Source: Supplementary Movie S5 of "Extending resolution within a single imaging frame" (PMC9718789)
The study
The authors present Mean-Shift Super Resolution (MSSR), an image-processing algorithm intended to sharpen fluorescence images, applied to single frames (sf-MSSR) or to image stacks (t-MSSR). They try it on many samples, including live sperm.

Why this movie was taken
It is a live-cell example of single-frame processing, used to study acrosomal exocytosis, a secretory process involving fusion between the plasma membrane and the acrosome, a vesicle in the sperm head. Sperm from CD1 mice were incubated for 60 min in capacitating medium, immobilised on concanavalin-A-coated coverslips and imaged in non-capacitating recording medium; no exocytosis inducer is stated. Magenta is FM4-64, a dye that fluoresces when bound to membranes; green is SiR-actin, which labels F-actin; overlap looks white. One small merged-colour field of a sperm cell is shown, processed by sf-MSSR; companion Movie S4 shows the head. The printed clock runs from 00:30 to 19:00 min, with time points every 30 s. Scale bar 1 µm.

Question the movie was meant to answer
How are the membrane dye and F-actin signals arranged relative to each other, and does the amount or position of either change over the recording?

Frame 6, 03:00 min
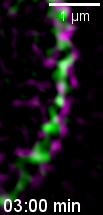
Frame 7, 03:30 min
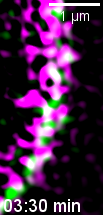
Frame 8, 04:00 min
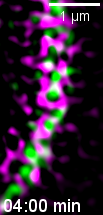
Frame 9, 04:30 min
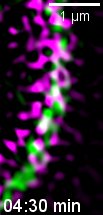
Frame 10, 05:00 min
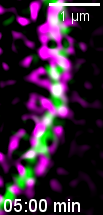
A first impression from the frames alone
Membrane–actin order reverses within one 30 s step as a deeper dye band appears, while a weak outer dye line remains. Seen: up to 03:00 FM4-64 forms one line with F-actin on its inner flank. At 03:30 the dye rises more than threefold and most of it lies inside the actin, while weak dye pieces still recur outside the actin near the original line. A shift between channels cannot put dye on both sides of the actin. Established: fusion of the plasma and outer acrosomal membranes lets an impermeant dye reach acrosomal membrane. Inference: a second membrane became dye-accessible in under 30 s, and the outer membrane was not fully shed. If the deep band is inner acrosomal membrane, as the authors state, the lingering outer line suggests incomplete shedding of the outer layers. A lysed cell could look the same, and the companion whole-cell view brightens at the midpiece in the same step.

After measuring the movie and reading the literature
Outer membrane line persists after sperm dye jump
In one mouse sperm the membrane dye abruptly brightens and spreads inside the actin layer at the head edge while a thin outer dye line remains visible to the end, but whether this is secretion, lysis or membrane stuck in place was not tested.

First, what could not be tested: one cell, one event, no acrosomal-content marker, no viability dye, no raw frames. Cause and membrane identity are therefore inference.

A mouse sperm head carries a plasma membrane over a flat secretory vesicle, the acrosome. The question is whether FM4-64 suddenly reached deeper membrane while the outer one stayed.

Seen: magenta rises 3.6-fold from frame 6 to 7. The same recording averaged over 100 images (S7) and the millisecond stacks S8 and S9 give the cleanest test. Dye lies about 105 nm outside actin at the start and 79-115 nm inside it at t13, with one sign in 100 of 100 sub-frames each time. A thin outer dye peak is present anteriorly in 10 of 10 sampled post-jump frames of S7, but in 0 of 10 posterior regional profiles. Equally bright edges elsewhere give no comparable side line, so ringing is unlikely.

Against the reader's wording: at frame 7 the dye straddles the actin, and in the single-frame movie only 47% lies inside it anteriorly. Separation grows until about frame 12, and the anterior offset falls to 6 nm by frame 38. The same step includes a ~60 nm jump of the whole cell in both channels and a blurred midpiece, one of the stated refuting conditions. It is not a full explanation, because the pattern outlasts refocusing, but it defeats the claim about speed. Printed panels also carry times 30 s later than identical movie frames. The outer line sits 110-160 nm inward at frames 7-10, later 50-70 nm, and follows cell drift incompletely; membrane stuck to the glass is possible.

Cause: exocytosis with an unshed cover fits the dorsal edge (40%). Yet dye rises 5-fold at the ventral edge and also at the midpiece, so permeabilisation is a serious rival (30%). Work with the same dyes reports midpiece rise after exocytosis and warns that FM4-64 alone is not definitive for exocytosis or death.

The paper already says that F-actin ends between membranes, while its scheme and legend say the outer membranes are lost; Fig. S34 shows the persistent line without comment. Retained shrouds are known from pig cryo-tomography. What is left is small: one live mouse cell in which an outer dye line lasts about 15 minutes, in tension with the source's drawing. Profiles from the deposited raw stacks and repeat cells, with content and viability markers, would decide.

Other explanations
1. Lysis/general permeabilisation (30%). For: simultaneous rise at midpiece, ventral edge and interior; displacement. Against: midpiece FM4-64 rise is also reported after spontaneous exocytosis with the same dye and mount (PMC11560130); F-actin lasts for minutes. Not separable here.
2. Focus/stage perturbation as sole cause (10%). For: ~60 nm jump in both channels, blurred midpiece. Against: band and line stay to f38 after the midpiece sharpens; dorsal actin stays 28.6 to 29.1 while dye rises x2.7. It does spoil frames 7-11 and any claim about speed.
3. Outer line is membrane stuck to the concanavalin-A glass, or a different level of the head projected into the image (15%). For: line and its beads follow cell drift incompletely. Against: the line keeps the head contour. Not excluded.
4. Side lobe/MSSR ringing (5%). Against: control edges. Caveat: saturation hides the true band-to-line ratio.
5. FM4-64 bleed into the SiR channel, biasing the actin position. For: green rises in the same step at ventral edge 54.6 to 88.6 and hook 39.5 to 81.2; the green peak shifts inward 100-155 nm, more than the ~60 nm cell shift. Against: dorsally, green peaks near the magenta trough.

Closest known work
Nearest: the source itself, PMC9718789 (opened): same cell, F-actin between membranes. Left over: the outer line persists in 10 of 10 sampled post-jump frames, in tension with its own 'lost' scheme.
PMC8708559 (opened at passages): pig sperm cryo-ET; plasma and outer acrosomal membranes shed as vesicles, and shrouds 'tend to remain associated with sperm heads'. Same idea of retained outer layers; differs in species, ionophore, frozen time points, vesicle cloud rather than a line, no actin or dye dynamics.
PMC11560130 (opened at passages): mouse sperm, FM4-64, SiR-actin, concanavalin A; head and midpiece FM4-64 rise after exocytosis including spontaneous; FM4-64 alone not definitive for exocytosis or death. Differs: midpiece focus.
PMC9046242 (opened): no match for the FM4-64 and vesiculation terms.
Titles/abstracts only: PMC10242118, PMC3295773, PMC2887851. The earlier live-sperm actin super-resolution paper was not found in the index, so it is unread and may already show this.

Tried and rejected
Duplicate frames: no identical neighbours. Side lobe: control edges negative. Channel shift: rejected by dye on both sides. 'Matches the whole-cell shift' (my earlier reading of the line position) is withdrawn: it fits the size of the step but not positions at f7-f10 or later drift. Fenestration holes: beads recur at similar image positions before and after (S6 f5 y=125,135,146; f38 y=125,134,145) despite drift, suggesting pixel-grid interpolation, but profile correlation f5-f38 is only 0.34: a lead. Raw frames not available here. Published pixel (117 nm / 5 = 23.4 nm) and scale bar (51 px/µm, 19.6 nm) disagree, so distances carry about 20% uncertainty.

